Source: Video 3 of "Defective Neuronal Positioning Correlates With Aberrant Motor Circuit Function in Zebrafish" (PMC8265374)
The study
The authors ask whether the position of facial branchiomotor neurons, hindbrain motor neurons that innervate jaw and gill muscles, matters for the output of the motor circuit. They film the heads of live larvae and use custom software to detect mouth opening caused by lower jaw movement, which they call gape.

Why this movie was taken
It belongs to the basic description of the assay in wildtype larvae of different ages. This larva is 7 days post fertilization (label "7 dpf"), apparently from the Tg(isl1:GFP) line, untreated. It is mounted on its side, with the trunk held in agarose and the head left free. Single panel, lateral view, greyscale brightfield on a stereomicroscope (90x); no fluorescent marker is shown. The caption gives 18 frames per second, 600 frames, played at real-time speed; the supplied file has a different frame count with many repeated frames, so exact timing is uncertain. No clock or scale bar.

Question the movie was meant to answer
Does the lower jaw move at this age and, if so, how often, how far and in what pattern over time?

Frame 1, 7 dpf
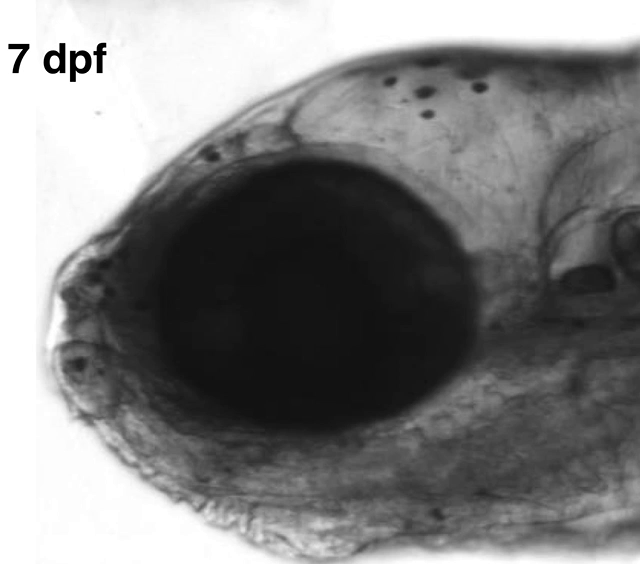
The system is the jaw motor circuit of a 7-day larva, an age when zebrafish normally feed and pump water across the gills. Facial branchiomotor neurons are born in the hindbrain, migrate toward the tail during embryogenesis, and send axons to hyoid-arch muscles of the jaw and gill cover. Trigeminal motor neurons drive mandibular muscles, including the adductors that close the mouth. Meckel's cartilage hinges as the lower jaw, and the hyoid skeleton moves with it to lower and raise the mouth floor. Gape is therefore a readout of combined motor output, not of facial neurons alone. Here the assay asks what a wildtype larva's jaw does, as a reference for larvae with misplaced neurons.

The head looks healthy, with a clear midbrain behind and above the pigmented eye and a dense otolith in the ear. The rounded lower jaw tip sits close beneath the snout, so the mouth appears closed or only slightly open; the bright notch above it could be a narrow gape or the contour of the upper lip. The skin beneath the jaw is wrinkled, probably slack that would let the mouth floor drop. One frame cannot tell a resting jaw from one caught mid-cycle.

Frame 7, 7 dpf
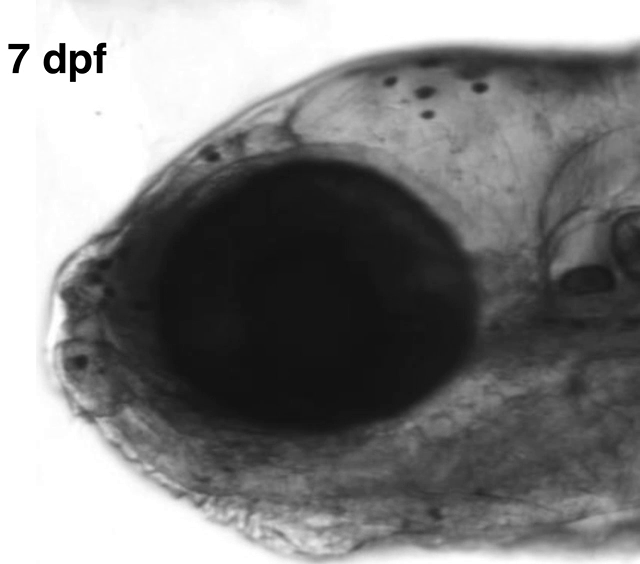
The mouth floor and lower jaw make a small movement while the mouth stays nearly closed, so the jaw apparatus is moving without a clear gape. The jaw tip, tracked by its pigment cell, rises very slightly toward the snout. The soft tissue behind it shifts, and the skin folds below the chin rearrange, becoming broader and smoother there. The eye, otolith and brain pigment cells hold still, so this is movement of the jaw apparatus and not of the whole head.

The changing folds support the earlier idea that this skin is slack that accommodates floor movement. The slight rise could be the end of a closing stroke or a small lift of the mouth floor. In zebrafish larvae, the trigeminal-driven intermandibular muscles and the facial-driven interhyoideus help move this floor, so facial motor output is a plausible contributor, but passive recoil would look similar. Such a small shift cannot show a rhythm, and the gape itself barely changes.

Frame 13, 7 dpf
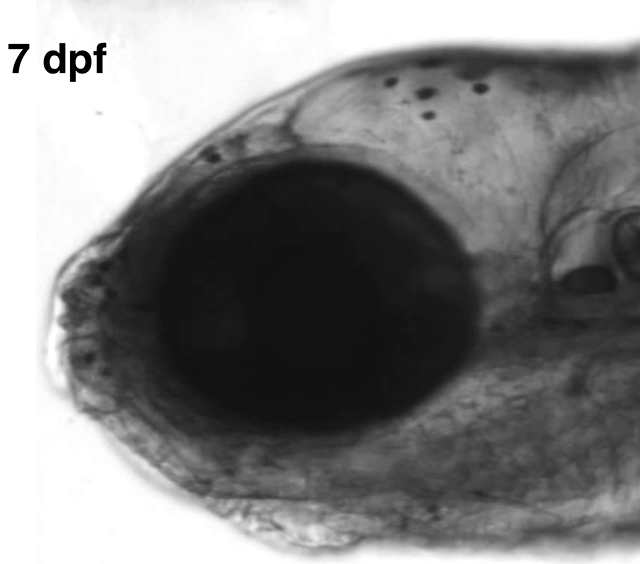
The larva makes a definite jaw stroke: the lower jaw tip is pulled back and slightly up against the snout, and the mouth floor lifts with it. The jaw barely moves at first, then shifts abruptly within about one recorded step, which fits muscle contraction better than slow recoil. The pigment cell in the chin moves back and up while the eye and brain pigment cells stay almost still. The chin profile flattens, the slack skin in front draws smooth, and lip tissue bunches where the paler gap was, so the mouth was probably slightly open before.

Mouth closing with floor elevation is the likeliest reading. Trigeminal-driven adductors could close the jaw while intermandibular muscles and the facial-driven interhyoideus squeeze the floor upward, as in buccal pumping in other fish. Some hyoid retraction could also explain the backward pull. No muscle activity or water flow is visible, and one stroke cannot establish a rhythm.

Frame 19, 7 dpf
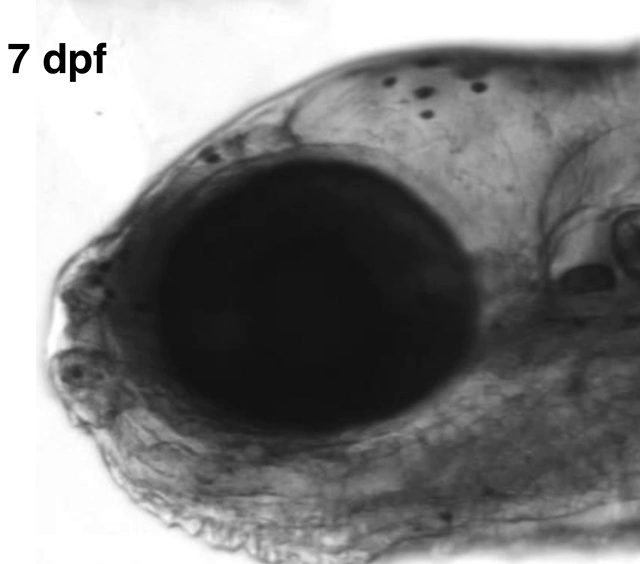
The jaw circuit now produces an unmistakable gape, in staggered steps. From the closed position the lower jaw swings far down in one recorded step, its chin pigment cell moving down and forward while the eye stays nearly still. The tissue bunched at the lips unfolds into a pale sheet of cheek skin spanning the gap. The mouth floor drops mainly after the jaw opens, and is bulging most when the jaw has already swung about two thirds of the way back up.

Opening first, then floor expansion, then jaw closure would draw water in and begin sealing the mouth before expulsion, as in fish buccal pumping; no flow is visible. Probably facial-driven hyoid muscles help open the jaw, sternohyoid muscles, served by other motor neurons, pull the floor down, and trigeminal adductors start closure.

Folds farther back under the mouth floor are deeper with the floor lowered, while the skin just behind the chin is drawn into a smoother slope. The front skin therefore behaves like slack that is taken up, and hyoid retraction probably compresses the skin behind it lengthwise.

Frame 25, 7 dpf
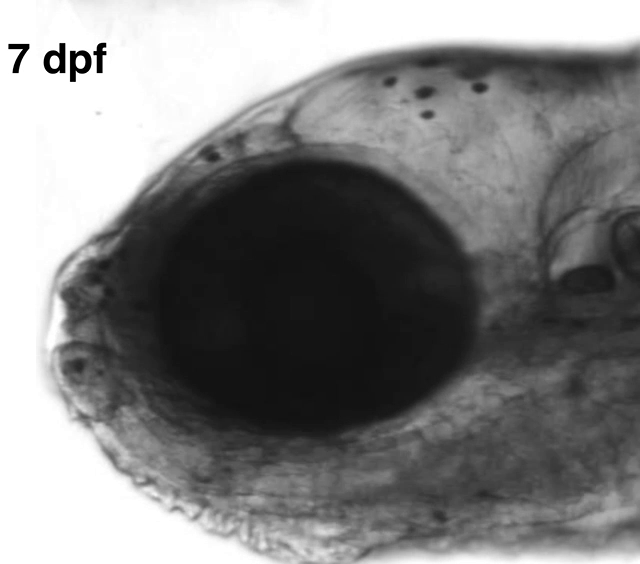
The jaw apparatus moves from expansion into recovery: the mouth floor lifts and comes forward while the jaw, already mostly shut, closes only slightly further. The floor's rise is fastest at first and slows as it nears its resting level; a short stillness before it is a repeated frame, so it is no evidence of a muscular hold. The chin pigment cell moves slightly up and the ventral pigment cell behind it moves toward the snout, with the head nearly still. The pale, creased tissue behind the jaw tip becomes more uniform, probably as the underlying floor and hyoid structures reposition.

Floor elevation after jaw closure fits the compression phase of buccal pumping, which would push water toward the gills. The facial-driven interhyoideus and trigeminal-driven intermandibularis, which join as the hyoid-raising protractor hyoideus in zebrafish [PMC2270811], probably pull the hyoid forward and up, though elastic recoil could contribute. The mouth returns to about its slightly open starting posture and does not seal, so an oral valve may limit backflow; neither valve nor flow is visible.

Skin folds persist as the floor rises, so hyoid retraction alone does not explain the rear folds, as I proposed.

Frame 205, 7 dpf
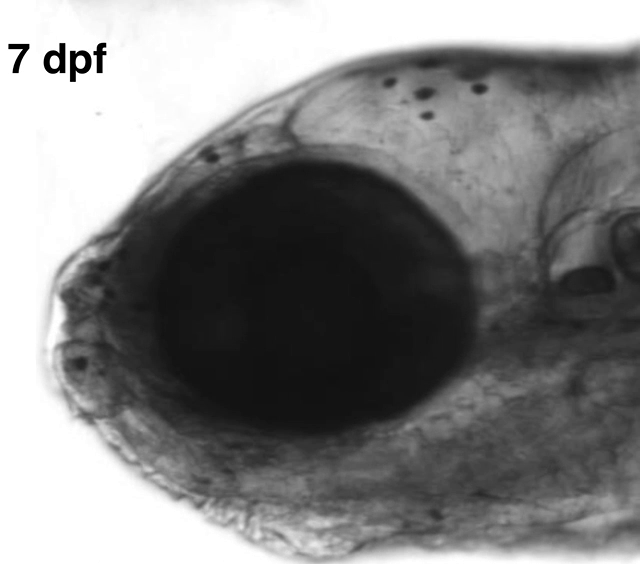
The jaw circuit repeats the earlier sequence, evidence for a stereotyped motor program rather than isolated twitches: eight gapes follow one another here, about 22 frames apart, or roughly 0.7 seconds if the file plays in real time. In the latest cycle the larva lifts and flattens its mouth floor in a brief squeeze, then swings the lower jaw down into a wide gape. The jaw returns most of the way while the floor still bulges, and the floor then rises, quickly at first and more slowly afterward. By the end, the chin pigment cell sits slightly farther back and up, with the mouth near its slightly open starting posture.

I described the earlier retraction mainly as closing; its place just before the gape, in seven of these eight cycles, now suggests a preparatory squeeze that empties the mouth before expansion.

The abrupt strokes suggest muscle bursts, probably timed by hindbrain circuits that alternate facial and trigeminal output. The slow recovery could combine low muscle tone and elastic recoil. Repetition fits gill ventilation. At this age skin still takes up most of the oxygen, although blocking buccal pumping at 7 dpf does reduce tolerance of low oxygen [PMC9923008]. Without visible flow, the function is not established.

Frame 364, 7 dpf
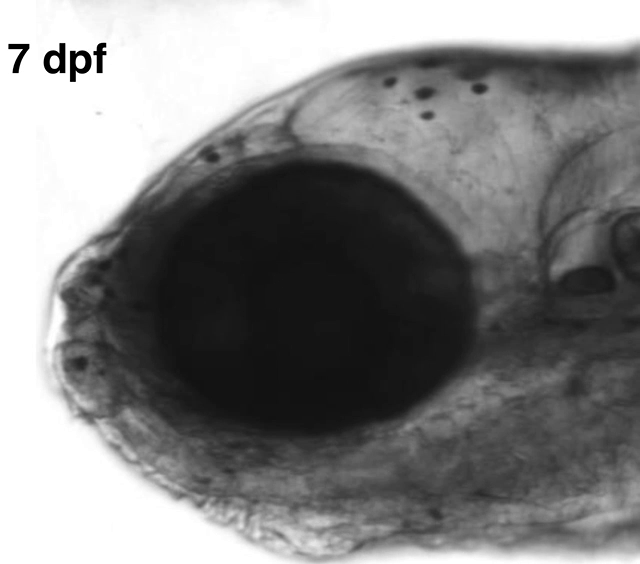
The jaw circuit keeps cycling through the same program and returns the head to the same resting posture. This is sustained rhythmic output with no sign of fatigue or drift. After many cycles, the chin pigment cell, the ventral pigment cell and the slightly open mouth sit almost exactly where they did before.

In the latest cycle the jaw rests and creeps very slightly up. The larva then squeezes: the chin moves back and up and the mouth floor flattens by about a twentieth of the eye's width. The jaw then drops abruptly, stretching the cheek skin across the gap. It swings about halfway back as the mouth floor reaches its fullest bulge, and jaw and floor then settle slowly to rest. This repeats the delay between gape and floor expansion, suggesting a reliably timed sequence of muscle groups, probably set by a hindbrain rhythm generator, although skeletal linkage between jaw and hyoid could contribute.

A clear squeeze precedes five of the seven gapes since the last note. It lasts about one recorded frame, so the weaker cases may be caught only partly by the sampling. The persistent rhythm favours ventilation over isolated feeding strikes, but water flow remains unseen.

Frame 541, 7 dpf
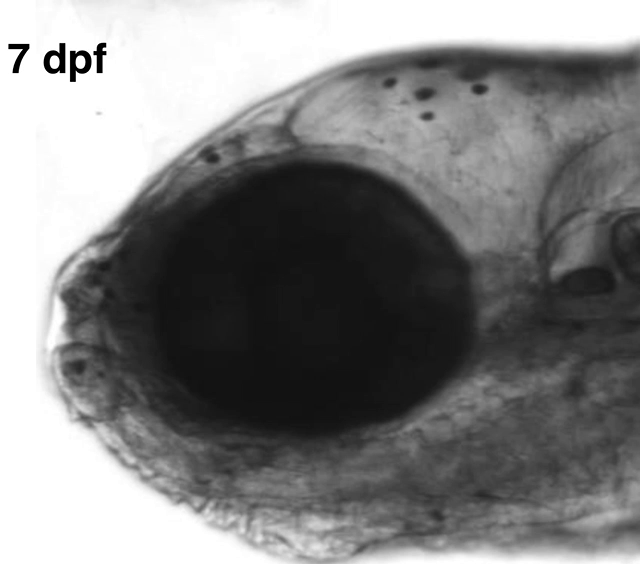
The jaw circuit is still cycling, and its resting state hasn't changed. The jaw sits slightly lower than before, but only because this cycle is caught earlier in its recovery. The larva holds the mouth nearly closed for about half the latest cycle, then drops the jaw abruptly, moving the chin pigment cell by about a tenth of the eye's width. The jaw closes partway while the mouth floor is still fully bulged, then both settle in progressively smaller steps.

This fast opening and slowing return suggests a brief burst in jaw openers, early closure by trigeminal adductors, then largely passive recoil and muscle tone. The jaw creeps slightly upward even in the pause, so the rest is probably the tail of recovery as well as a gap between bursts.

No distinct squeeze shows before this last gape, but it comes before each of the other seven gapes in this stretch. The squeeze lasts about one recorded frame and the recording skips such a moment here, so it is more likely missed than absent. I therefore still treat it as a regular phase. The sustained sequence still favours ventilation.

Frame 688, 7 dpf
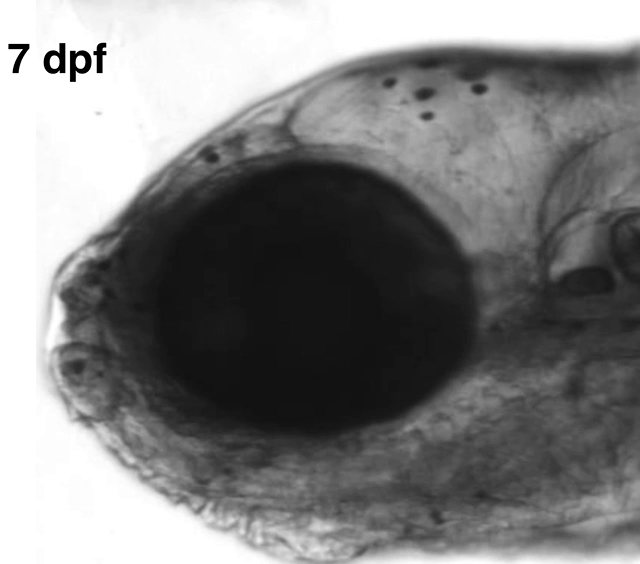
The jaw circuit keeps its rhythm but now delivers deeper gapes: the six strokes since the last note carry the chin pigment cell about an eighth of the eye's width on average, against about a tenth before. The resting apparatus has not drifted: chin pigment cell, mouth opening and mouth floor are back almost where they were many cycles ago. In the latest cycle, a long, nearly closed pause ends in a strong squeeze that pulls the chin back and flattens the mouth floor. The jaw then drops abruptly, and it stays wide open over two successive samples while the floor begins to descend. The jaw swings mostly shut as the floor bulges furthest, and both recover with a slowing tail.

Tissue behind the jaw tip turns paler during floor expansion, probably because the mouth cavity widens and its floor thins, letting more light through. This fits suction and a hyoid stroke lagging the jaw stroke. No inflow is visible, but as the floor rises after one gape a faint speck moves outward from the front of the lips. Recovery may therefore push some water forward as well as toward the gills.

The folds nearest the chin again smooth out as the jaw drops, so slack skin at the front is taken up.

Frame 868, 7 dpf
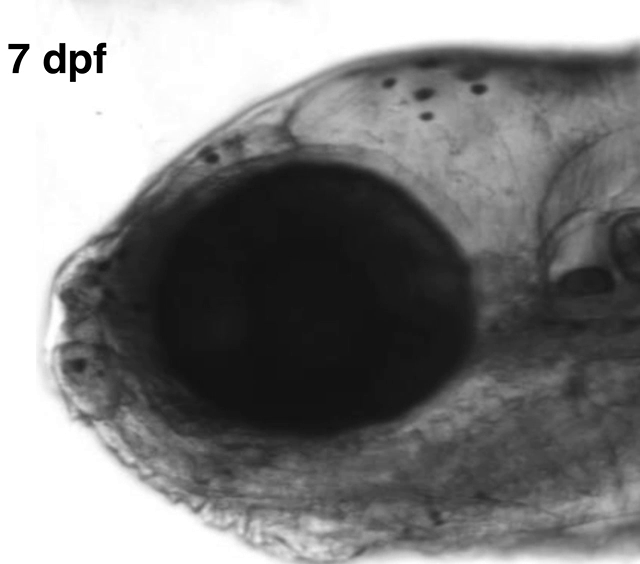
The jaw circuit is still producing deep gapes, with the resting jaw and mouth floor essentially unchanged after many more cycles. The seven strokes since the last note average about an eighth of the eye's width, as in the previous stretch. The increase over the early strokes of about a tenth is therefore sustained, probably through stronger or longer bursts in the jaw openers. In the latest cycle, a long, nearly closed pause with a slight upward creep gives way to a quick flattening of the floor, which blurs straight into the jaw drop. The mouth floor then expands while the jaw begins to shut, and both settle with a slowing tail.

A suspended particle beneath the chin drifts slowly during the pause. It is then pushed down and slightly tailward as the floor flattens and the jaw starts to open, moves forward while the jaw is wide, and finally moves forward and up while the floor expands. In an earlier cycle another particle was likewise pushed down during the squeeze, before the jaw dropped. The stroke therefore moves the surrounding water, probably pushing it away in the squeeze and drawing it toward the mouth in expansion. The particle does not enter the mouth before it leaves view, so inflow and gill ventilation remain inferred.

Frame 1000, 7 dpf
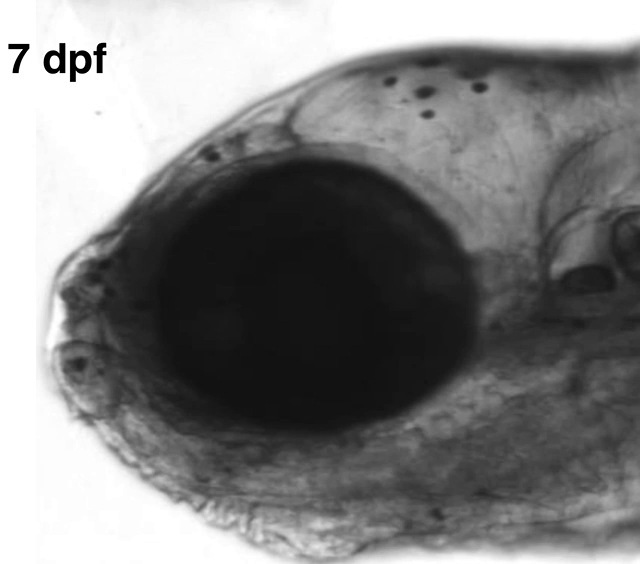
The jaw circuit runs further full cycles, each bringing jaw and floor almost back to the earlier resting posture, and another gape is under way when the recording stops. The last frame repeats the movie's opening image, so it says nothing about the final posture. A squeeze clearly precedes the last complete gape: the mouth floor flattens while the jaw tip lifts and moves back. A faint outline of the floor's resting edge remains in that sample, suggesting motion fast enough to blur or blend two positions.

The squeeze shows in four of the six cycles since the last note, as expected for a regular but very brief phase. Probably trigeminal-driven adductors and intermandibularis act with the facial-driven interhyoideus to empty the mouth before openers take over.

In that cycle the jaw then drops abruptly, carrying the chin pigment cell rather less than a tenth of the eye's width from rest, and starts closing while the floor still expands. After one more deep stroke at the start of this stretch, the strokes are back near their early, smaller size. In three pauses or recoveries a small speck moves outward at the mouth, twice starting between the lips. This suggests that some water leaves forward through the partly open mouth as the floor rises. Compression, expansion and recovery fit ventilatory pumping, though no water is seen entering.

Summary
Hindbrain motor neurons drive the jaw and hyoid muscles, which pump the mouth cavity through linked cartilages. This larva repeats one program throughout the movie. A brief squeeze flattens the mouth floor, the jaw drops abruptly, the floor usually reaches its fullest bulge once the jaw is partly shut, and both recover with a slowing tail. There are 43 gapes in about 1000 file frames, 18 to 30 frames apart from onset to onset. If the file spans the 600 original frames at 18 per second (33 seconds), that is about 1.3 gapes per second, 0.6 to 1.0 seconds apart. Gapes average about 22 frames apart in the first half and 25 in the second, so resting posture is stable but the rhythm slows slightly. Gill ventilation is the likeliest function. At this age skin still takes up most of the oxygen, and breathing movements of young larvae are described as infrequent in well-oxygenated water and irregular until about 8 dpf [PMC9923008], so this steady rhythm may reflect raised respiratory drive in a mounted larva. Probably trigeminal neurons drive closure, facial neurons help open the jaw and raise the floor, and other motor neurons help lower it; the movie shows no neural or muscle activity. Drifting particles show that the strokes move water near the mouth, but none is seen going in.

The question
The movie clearly shows that the lower jaw moves at 7 dpf, regularly and without a long stop, from about frame 15 to the end. Relative to a head landmark, strokes carry the chin pigment cell about a fourteenth to a seventh of the eye's width, averaging about a ninth; some peaks fall between samples, and without a scale bar there is no absolute size. The pattern is a squeeze, a brief opening and a slow recovery. The recording ends during a gape, and its last frame repeats the first. Frequency depends on the assumed real-time playback, which the frame counts support. One wildtype larva cannot show variation between animals or whether facial neuron position matters.

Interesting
1. The floor's peak follows the jaw's by about one to two recorded frames on average. This could mean staggered bursts in separate motor pools, or passive coupling between jaw and hyoid. I am confident that the floor tends to lag but not of its cause. High-speed video with calcium imaging or electrical recording from identified muscles, plus selective ablation of facial or trigeminal neurons, would separate these.

2. The squeeze before opening is visible in 33 of 43 cycles. It lasts about one recorded frame, and seven of the ten cycles without it open just after a frame skipped in the sampling, so it is probably a regular phase. In at least one cycle a particle below the chin is pushed away before the jaw drops, which suggests that the squeeze displaces water, though not necessarily out of the mouth. Confidence is fairly high for regularity, low for expulsion. Filming at several hundred frames per second, with dye or beads at the mouth, would test both.

3. Gapes deepen from about a tenth to about an eighth of the eye's width between roughly frames 540 and 890, then shrink again, and deeper gapes tend to follow longer intervals. A head shift does not explain this. It could reflect changing respiratory drive, arousal, or a longer refilling of the motor program between bursts. Confidence is moderate for slowing and for depth. Longer recordings at controlled oxygen and temperature would test this.

4. A few specks move outward at the lips during recovery or the pause. The mouth may leak water forward as the floor rises, with an incomplete oral valve, or the specks may simply be passing beside it. Confidence is low; beads filmed from two angles would decide.

